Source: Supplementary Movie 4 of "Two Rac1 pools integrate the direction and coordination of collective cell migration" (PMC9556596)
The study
The authors image border cells, a small cell group that migrates together in the Drosophila egg chamber, in dissected live egg chambers. They use light-controlled Rho-family GTPases to study actin in protrusions and elsewhere in the group.

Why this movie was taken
A leader border cell expresses photo-activatable active Cdc42 (PA-Cdc42Q61L) and LifeAct-GFP, an F-actin marker. Blue light is given at the leading protrusion tip every 10 s; a dotted circle should mark the lit region, but is not visible in the two frames checked. The panels are computed maps of one protrusion, not raw fluorescence. Left: PIV, arrows for actin flow direction and colour for speed (bar 0 to 5, unit not printed; paper uses µm/min). Middle: divergence (bar 0 to -1, arbitrary units); more negative means flows converge. Right: flow direction relative to cell motion, as cos(θ) (bar 0 to -1); the methods define negative as retrograde, but check colours against the arrows. Printed clock 0 to 200 s, 21 frames. No scale bar seen.

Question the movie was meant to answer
Does local Cdc42 activation at the protrusion tip affect the speed, direction or convergence of actin flows in the protrusion, and if so where and when?

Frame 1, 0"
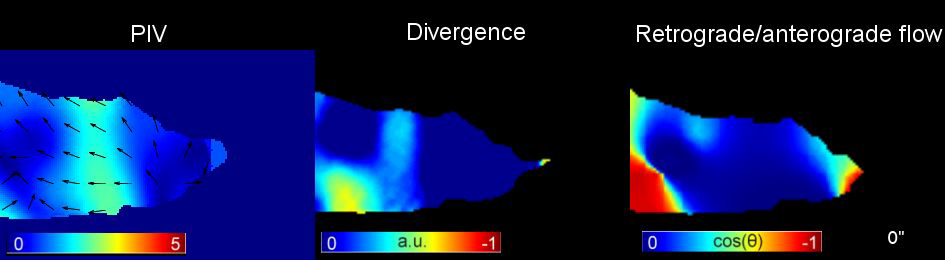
The system is the leading protrusion of a border cell, the front cell of a small cluster that normally pulls itself between nurse cells toward the oocyte. In migrating cells generally, actin assembles near the front membrane and the network moves rearward, driven by polymerization and myosin contraction; adhesion can convert that movement into traction. Cdc42 can promote both actin assembly and, through kinases such as MRCK or Pak, actomyosin activity, so activating it at the tip asks whether a local signal reshapes flow locally or along the whole protrusion.

At 0 s LifeAct-GFP-labelled actin is already flowing rearward through mid-protrusion, where arrows point from the tapered tip toward the cell body at roughly 2 to 2.5 on the speed scale. Flow is slower toward the tip, where some arrows turn sideways or forward. Near the base, rearward flow meets forward-directed flow, and the divergence map shows its strongest broad convergence there, with a weaker band where the fast stream slows. Actin is probably being compacted or disassembled at these sites. The direction map's low end coincides with rearward arrows and its "-1" end with forward ones, so I trust the arrows over the printed sign. This serves as the starting state; with one frame, no response to light can be inferred.

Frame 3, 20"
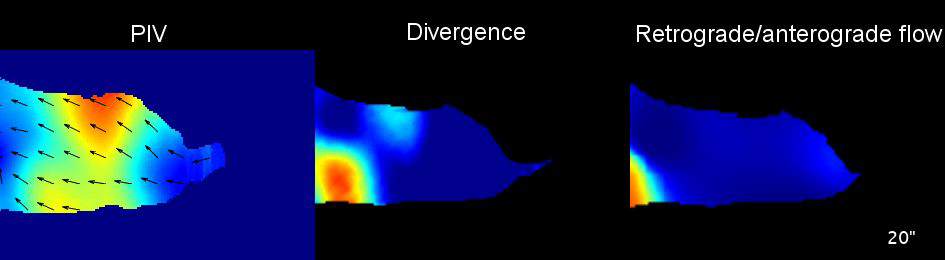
The protrusion's actin network is now moving rearward faster and more coherently. Mid-protrusion flow rises from about 2 to 2.5 to roughly 3 by 10 s, then exceeds 4 along one flank at 20 s. The sideways and forward arrows near the tip turn toward the cell body by 10 s, and the forward-flow zone at the base shrinks. More actin therefore arrives at the base, where convergence strengthens steadily, while the weaker mid-protrusion band retreats to the faster flank.

The order fits a response to Cdc42 at the tip, but the tip itself stays slow and speed increases away from it. A push from tip polymerization alone would not readily give that pattern; myosin contraction farther back, pulling the network, probably contributes, as might weaker coupling to adhesions. Myosin and adhesions are not shown. A spontaneous surge also remains possible: in the study's wild-type protrusion, which is not photoactivated, mid-protrusion flow also climbs, from about 1.5 to above 3.5, though over some two minutes rather than 20 s.

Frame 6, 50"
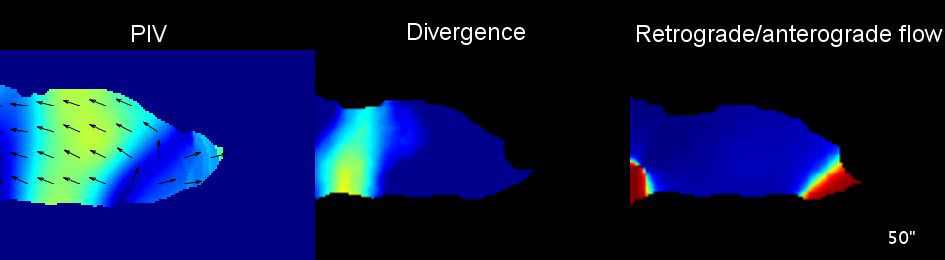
The rearward surge peaks and subsides while actin near the tip reverses. Mid-protrusion flow stays above 4 along the fast flank at 30 s, then falls to about 3 and evens out across the width by 50 s. Base convergence follows, strongest at 30 s, then weakening into a band across the protrusion as less actin piles in from the front. A small forward flow persists at one corner of the base throughout, so part of this convergence still comes from opposed streams.

Near the tip, flow turns sideways at 30 s, forward by 40 s, and by 50 s moves forward at about 1.5. A nearly still zone now separates the two streams. Actin leaving it both ways suggests local assembly or stretching of the network; the divergence scale shows only convergence, so it cannot distinguish them.

Cdc42-driven assembly could feed the forward stream, but the tip does not clearly lengthen, and flow estimates in so narrow a region are less secure. The rearward alignment near the tip noted earlier was therefore transient, so repeated illumination has not simply sustained faster retrograde flow.

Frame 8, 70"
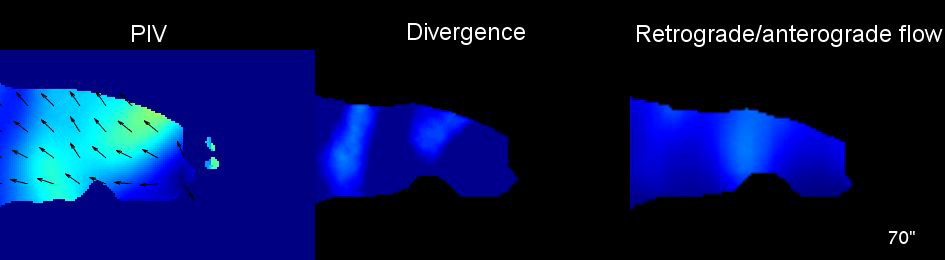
The protrusion's actin returns to predominantly rearward flow, but more slowly and less directly than during the surge. Mid-protrusion speed drops to just under 2 by 70 s, and the fastest stream, near 2.5, now lies farther forward along one flank. The forward stream at the tip shrinks at 60 s and is nearly gone at 70 s, leaving slow, poorly aligned flow there. The forward corner at the base also turns rearward. If Cdc42-driven assembly fed the tip stream, continued pulses did not sustain it.

Arrows tilt toward one flank, most strongly mid-protrusion, where the direction map becomes less purely retrograde. Base convergence weakens further as less actin arrives, while a smaller site strengthens behind the fast frontal stream. Contraction is probably being redistributed along the cortex, though uneven adhesion drag could also deflect and slow the network.

The actin-containing outline also loses its narrow tip and gains a notch in one flank. That may be partial retraction or local actin loss, but thresholding of dim LifeAct-GFP could look the same.

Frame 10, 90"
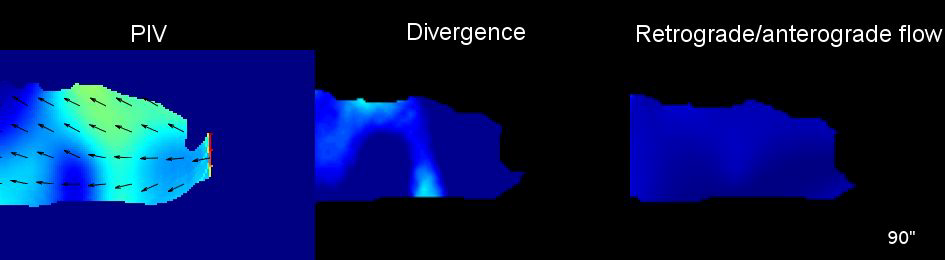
The protrusion's actin realigns into a coherent rearward flow, split by a local slow patch. At 80 s arrows still tilt toward one flank mid-protrusion; by 90 s they point mostly toward the cell body and the direction map is almost uniformly retrograde. The fast stream, still about 2.5, broadens rearward along that flank. The tip, slow at 80 s, joins at roughly 1.5; the extreme speeds at its outer edge are probably mask-edge errors.

On the opposite flank, actin nearly stalls in a patch that appears at 80 s and enlarges by 90 s. Convergence, almost absent at 80 s, returns at 90 s just in front of this patch and along the fast flank, linking with the base in an arch. Actin may be piling up against local adhesion drag, but the patch lies beside the former notch, so weak LifeAct-GFP signal could equally lower the estimated speed.

The notch has refilled, so the earlier outline loss was not lasting retraction. Renewed tip-to-base flow is compatible with continued Cdc42 input, but it is slower than the first surge.

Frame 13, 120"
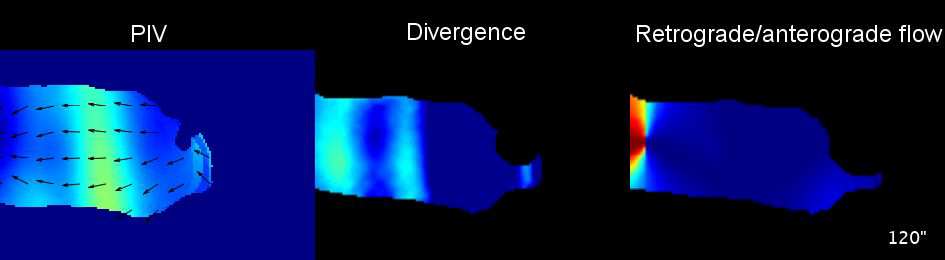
The protrusion's actin flow shifts from one-sided to symmetric, with a contractile-looking zone now spanning its width. The flank stream peaks near 3 at 100 s, then spreads across, and by 120 s forms a transverse band at about 2.5. The slow patch on the opposite flank shrinks from 100 s and is gone by 120 s, so any adhesion brake there was short-lived.

Convergence strengthens until its total over the protrusion nearly matches the first peak at 30 s, although flow is slower and no site is as intense. The arch resolves into two bands: one on the rear side of the fast band, where actin decelerates, and a stronger one at the base. There, forward flow reappears at the edge from 100 s and widens, again opposing the rearward stream. Such opposed flow also recurs in the study's wild-type protrusion, so it does not require added Cdc42. Myosin-driven contraction at the base is a likely cause: myosin is unseen here, but another border cell group in the study has a myosin-rich site at the neck of its protrusion.

Behind the lit tip, actin stays rearward but slows to about 1. Continued Cdc42 input therefore coincides with faster flow deeper in the protrusion than at the front, compatible with pulling from behind; an intrinsic oscillation remains possible.

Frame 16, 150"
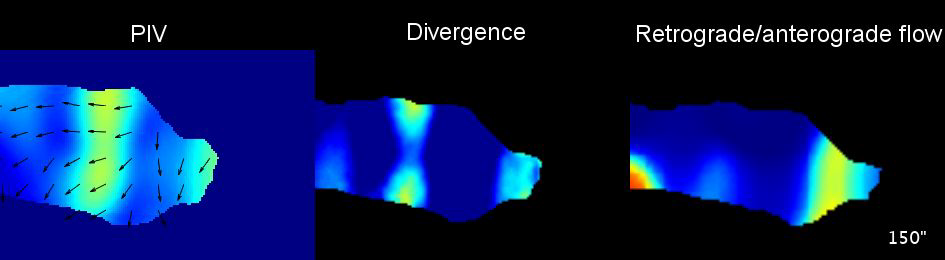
The protrusion's main contractile-looking site moves from its base to its middle because the base fades, while actin behind the tip stops moving straight back. The fast transverse band is first strongest on one flank, near 3 at 130 s, then evens out across the width at about 2.5 to 3 by 150 s. The convergence band just behind it gathers at both flanks and thins at the centre, without growing much overall. At the base, forward flow retreats to one corner and convergence fades, so the opposed flows there were short-lived. Stronger flank than central convergence suggests contraction along the cortex, probably by myosin, though uneven adhesion drag is possible.

From 130 s, actin behind the tip turns toward one flank, running almost sideways by 150 s. The tip itself moves obliquely rearward at about 2 to 2.5 and slows into this zone, where new convergence appears. Cdc42 may be driving local compaction there, but this starts late; sideways swinging of the tip would give similar arrows, and the narrow outline limits precision. A notch beside the tip refills by 150 s, which argues against lasting actin loss.

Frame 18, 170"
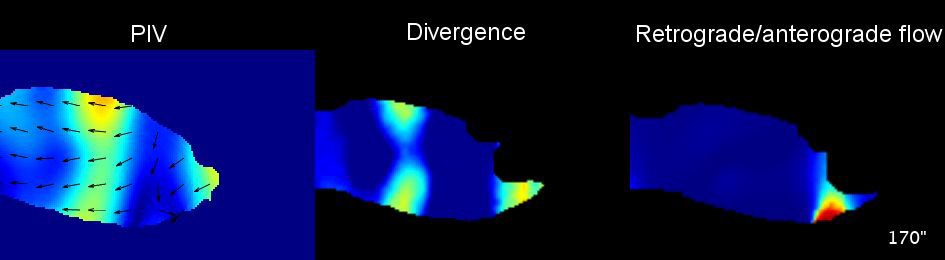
The protrusion's actin now shows a two-part flow: a straight rearward stream through the middle and base, and local compaction at the tip. The mid-protrusion band holds its place and reaches about 3.5 on one flank, while arrows behind it lose their sideways tilt and the forward-flow corner at the base disappears. Base convergence fades, but the paired flank sites persist almost unchanged, which favours a stable zone of cortical contraction or braking there over a wave still moving forward.

At the front, tip actin moves obliquely rearward at about 3, then drops below 1 just behind it. The sideways zone shrinks to one flank, where a small patch turns forward against the tip's stream, and tip convergence becomes stronger but narrower. Cdc42-driven contraction could be compacting actin locally, now more plausibly than at 150 s, although a bending or withdrawing tip remains possible. The narrowed front and new notch differ between maps, so they are weak evidence for retraction.

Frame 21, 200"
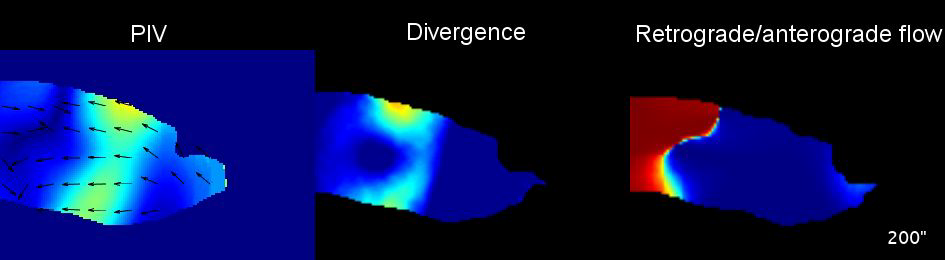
The protrusion's base reverses direction, so actin again closes on the middle from both ends. Flow at the base slows at 180 s, turns sideways to forward along one flank by 190 s, and by 200 s moves forward at about 1 there, with slower, turning flow on the other side; this is the widest forward zone of the movie. The mid-protrusion stream still runs rearward at about 2.5 to 3, and convergence extends from the paired flank sites around a weakly converging centre. Contraction, probably by myosin, could be pulling base actin forward, although forward movement of the cell body would look similar.

At the tip, rearward flow falls from above 3 at 180 s to about 1.5, the small forward patch vanishes, and convergence disappears, so the tip compaction was transient.

Across the movie, pulsed Cdc42 activation accompanies recurring, shifting flow and convergence well behind the tip. The study's wild-type protrusion, not photoactivated, also shows fast rearward flow and recurring forward flow at the base, so these features alone do not prove a Cdc42 effect. A protrusion lit while carrying inhibitory Cdc42 instead soon slows to near or below 2 and almost loses convergence, which supports a need for Cdc42 activity, from one cell per condition.

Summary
Actin in this leading border-cell protrusion behaves as a moving network whose rearward flow speeds up, slows and sometimes meets forward flow. In migrating cells generally, front assembly and myosin contraction drive such flow, while adhesion resists it; only LifeAct-GFP-labelled actin was followed here.

At 0 s, actin flowed rearward at about 2 to 2.5 and converged mainly at the base. It exceeded 4 mid-protrusion at 20 to 30 s, as base convergence peaked. Tip actin then reversed, moving forward by 50 s, and convergence almost vanished by 80 s before coherent but slower rearward flow returned by 90 s. A flank stream became a transverse band by 120 s, again with opposed flow at the base; total convergence then nearly matched the first peak, split between base and mid-protrusion. From 130 s the base fades and the mid-protrusion band gathers at paired flank sites, which lasted to the end. Tip compaction at 150 to 180 s was transient. By 200 s base actin moved forward against the persisting stream, so actin closed on the middle from both ends, probably through contraction.

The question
Partly. During tip illumination, flow speed, direction and convergence all change, mostly away from the tip. There is one clear surge: average mid-protrusion speed reaches about 3 at 20 to 30 s, falls to about 1.6 at 80 s, then stays near 1.7 to 2.1, with only local flank peaks of about 3.4 at 160 to 180 s. Direction reverses near the tip at 40 to 60 s and strongly at the base by 200 s. Convergence peaks at the base at 30 s and across base and middle at 110 to 120 s, then persists mid-protrusion; tip convergence is brief.

This fits local Cdc42 activation affecting actin along the protrusion, but does not prove it. The movie has no visible lit region or verified unlit baseline, and flow was already rearward at 0 s. The study's wild-type protrusion, not photoactivated, also reaches about 3.7 and repeatedly shows forward flow at its base, so these features occur without added Cdc42. A protrusion lit while carrying inhibitory Cdc42 slows to near or below 2 after 20 s and almost loses convergence. That contrast supports a need for Cdc42 activity, but each condition is one cell. If PA-Cdc42 uses a LOV domain, as PA-Rac1 does, its blue absorption (PMC4428443) means light exciting LifeAct-GFP might also activate it beyond the tip.

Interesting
First, the main convergence site moves from base to mid-protrusion, then stays on both flanks at 150 to 200 s. Cortical actomyosin may form a contractile collar; adhesion drag could also brake flow there. The pattern is clear, its cause uncertain. In another border cell group of the study, myosin concentrates at the protrusion neck, which better fits the base site than the mid-protrusion pair. Imaging myosin and adhesion markers with actin, then inhibiting myosin, would separate these.

Second, tip actin moves forward at 40 to 60 s, across a nearly still zone from rearward flow. Front and middle networks may briefly uncouple, or new actin may assemble between them. I am moderately sure of the reversal, less of its meaning, because the tip is narrow. Actin photobleaching and a map including positive divergence would help.

Third, forward flow occupies part of the base in three episodes, at 0 to 50 s, 100 to 160 s and 190 to 200 s, suggesting pulsatile contraction. Confidence is low over so few cycles, and cell-body movement could look similar. Longer lit and unlit recordings, corrected for cell movement, would test it.

